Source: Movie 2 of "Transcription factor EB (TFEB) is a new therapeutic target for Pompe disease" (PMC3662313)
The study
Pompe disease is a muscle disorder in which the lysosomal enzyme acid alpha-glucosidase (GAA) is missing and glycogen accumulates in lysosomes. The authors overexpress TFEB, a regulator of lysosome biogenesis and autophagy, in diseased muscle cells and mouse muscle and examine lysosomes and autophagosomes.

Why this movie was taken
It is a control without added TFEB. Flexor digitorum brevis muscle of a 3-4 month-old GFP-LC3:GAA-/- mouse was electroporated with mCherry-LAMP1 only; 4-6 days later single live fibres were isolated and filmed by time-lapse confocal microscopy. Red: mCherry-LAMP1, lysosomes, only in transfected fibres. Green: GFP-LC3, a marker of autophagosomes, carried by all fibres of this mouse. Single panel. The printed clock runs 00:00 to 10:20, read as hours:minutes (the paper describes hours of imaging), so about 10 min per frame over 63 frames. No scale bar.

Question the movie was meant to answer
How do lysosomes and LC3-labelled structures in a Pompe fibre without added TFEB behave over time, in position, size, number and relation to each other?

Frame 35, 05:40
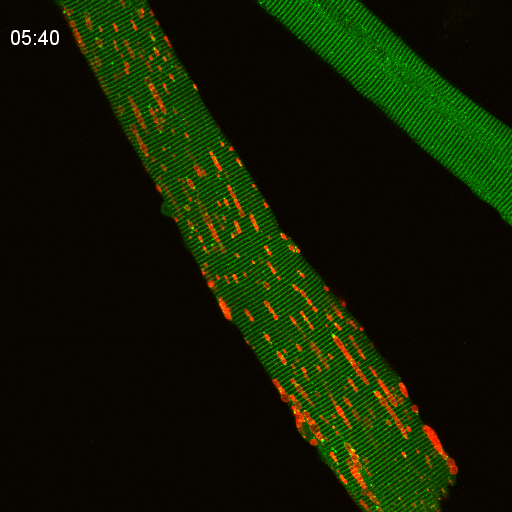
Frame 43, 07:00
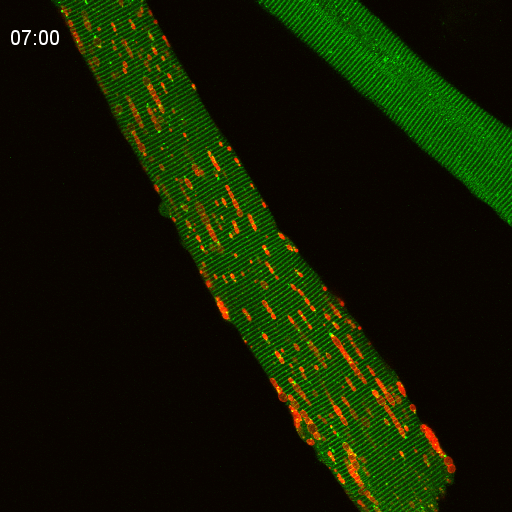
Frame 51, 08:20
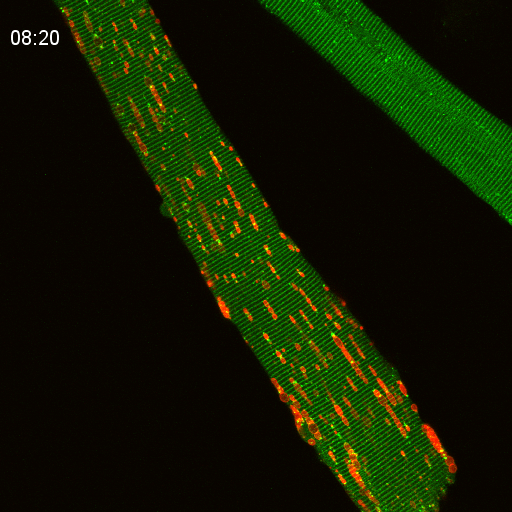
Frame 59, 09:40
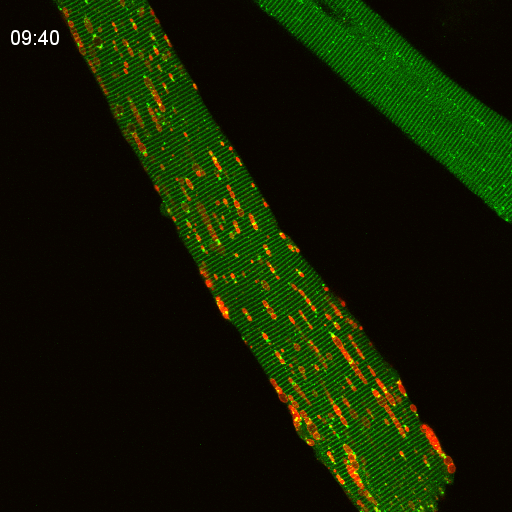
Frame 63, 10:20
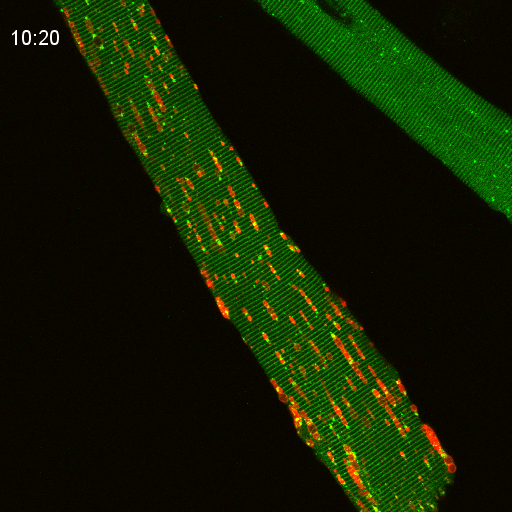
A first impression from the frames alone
LC3 on widening lysosomes may be placed directly on the lysosomal membrane rather than brought by docked autophagosomes. Seen: LC3 gathers at both ends of the lysosome that rounds up and widens, and around the edge of a second widening vesicle. It stays there for hours and no autophagosome can be followed arriving. Known: when lysosomes are osmotically stressed or damaged in other cells, ATG8 proteins can be attached directly to the single lysosomal membrane (V-ATPase and ATG16L1 dependent), or the damaged lysosome can be enclosed by autophagy. Inference: part of the LC3 rise in this Pompe fibre could be a response to swelling lysosomes, and not only stalled autophagosome delivery. This would change what an LC3 punctum means in the disease. Patches rather than complete rims weaken the idea, and docked autophagosomes explain the frames at least as well.

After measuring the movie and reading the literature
LC3 caps lysosome ends, unrelated to swelling
In one Pompe muscle fibre an autophagy marker gathers over hours as compact spots at the ends of many lysosomes, whether or not they widen; this fits an ordinary stress-induced autophagosome surge better than a coating placed on swelling lysosomes, but membranes could not be counted.

The question is whether LC3 on widening lysosomes in this Pompe fibre was put directly on their membrane because they were swelling. The deciding tests (autophagy-gene loss, damage reporter, electron microscopy) cannot be run on movies, so the mechanism is untested.

One of the two named cases is real. A lysosome in the narrower part doubles in width, about 2.2 to 4.4 µm, and carries two compact LC3 caps at its ends for about six hours; its flanks stay near background. The second does not behave as described: it has one LC3 spot at one end mainly before it widens, then loses it.

Across this one fibre, 106 of 126 lysosomes have more LC3 at the poles than at the flanks late on, though only 45 pass a positive threshold. None of those 45 has a near-complete rim; the test recovers bright synthetic rims but misses faint ones. Widening does not predict LC3 gain (rho -0.05, n=172), while the same width measure detects dimming of central LAMP1 (rho -0.31). Of four widening vesicles traced without merging, three show LC3 before clear widening and one widens with almost no LC3. Against this reading, in two of the three most LC3 accumulates during or after widening. The untransfected neighbour also gains LC3 puncta. Pole-over-flank LC3 rises in three of three other measured movies, but there LC3 in the lysosome core ends higher than at the poles, so the ends are not the only site. The widening test was not repeated elsewhere.

The simplest account is a stress-induced surge of ordinary autophagosomes that form or dock at lysosome ends, perhaps because both share narrow channels between myofibrils (inference). No full arrival was followed, and 212 of 263 late puncta lie on or beside LAMP1, so attachment to membrane patches or fragments, resembling puncta reported after chloroquine in fibroblasts (PMC12128658), is not ruled out for single caps.

The source paper already describes stress-induced LC3 surges in Movies 5 and 2 and reads LC3/LAMP1 overlap as fusion. I opened Fig. 5 and searched both supplements; Fig. 4 was not opened as an image. In the passages read, end placement and single-membrane attachment are not mentioned. Direct attachment is well described in other cells; a limited search returned no Pompe muscle report. What remains new is a modest positional detail in one fibre, so I score the finding low.

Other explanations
1. LC3 attached directly to the limiting membrane of swelling lysosomes (first reader; about 8%). For: persistent caps, LAMP1 overlap, no complete arrival seen, most LC3 on lysosome 1 comes after widening starts. Against: 0 of 45 rims, no correlation with widening (n=172), one vesicle swells without LC3. Faint rims not excluded.

2. LC3 attached to small LAMP1-positive fragments or patches beside a swollen lysosome (about 7%). For: resembles the 1 µm LC3/LAMP1 puncta in PMC12128658. Against: stable lysosomes gain as much LC3 as widened ones; no damage marker.

3. Lysophagy (about 4%). Against: caps never spread round lysosome 1 in about six hours.

4. LC3 delivered into the lumen by fusion (part of the signal elsewhere). Core LC3 exceeds the pole late in Movies 5, 6 and 7. In lysosome 1 the lumen stays dark, though acid quenching of GFP could hide it.

5. Bleed-through or display artefact (under 2%): excluded by a check. 

6. Focus drift producing some apparent widening: possible for single vesicles; does not explain the LC3 rise, but would weaken the widening test.

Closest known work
Nearest for the movie: PMC3662313 (source, opened): same movie, stress-induced LC3 surge with LAMP1 overlap read as autophagosome-lysosome fusion. Left as new: only a measured preference for lysosome ends over flanks and its independence from widening, in one fibre.

Nearest for the mechanism: PMC12128658 (opened, passages): after chloroquine, wild-type cells show LC3 on the limiting membrane of about 4 µm swollen lysosomes; ATG16L1-null cells show about 1 µm LC3/LAMP1 puncta beside LC3-free swollen ones. Same: puncta beside a swollen vacuole. Differs: fibroblasts, drug, genetics.

PMC10561555 (opened, passages): lysosome damage causes direct ATG8 attachment within minutes, largely without ATG13. Differs: drug damage, cultured cells.

PMC4135233 (opened, passages): Pompe review, same type of time-lapse, impaired fusion in build-up areas; no swelling link.

Search results only, not opened: PMC9082624, PMC10791558, PMC11361636, PMC10481663.

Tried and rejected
Bleed-through: rejected. Stripe-subtraction bias: synthetic full rims give pole 27 vs flank 21 and pole>flank 0.74, so a modest bias exists, far below the observed 14.5 vs 1.4. Mask width of lysosome 1 after about frame 48 merged with neighbours and was discarded; perpendicular width used instead. Traces at 164,118; 224,246 and 166,56 jump by merging and are not used; 205,270 and 208,263 are the same vesicle and counted once, and its LC3 shows a brief small bump (about 110) at widening. Merges in the first widening test led to a repeat by another method, same null; the widened group there may still contain merges. The a check row nearest lysosome 1 is another lysosome. The printed clock inflated early counts; masked later, and a check recounts with it masked.

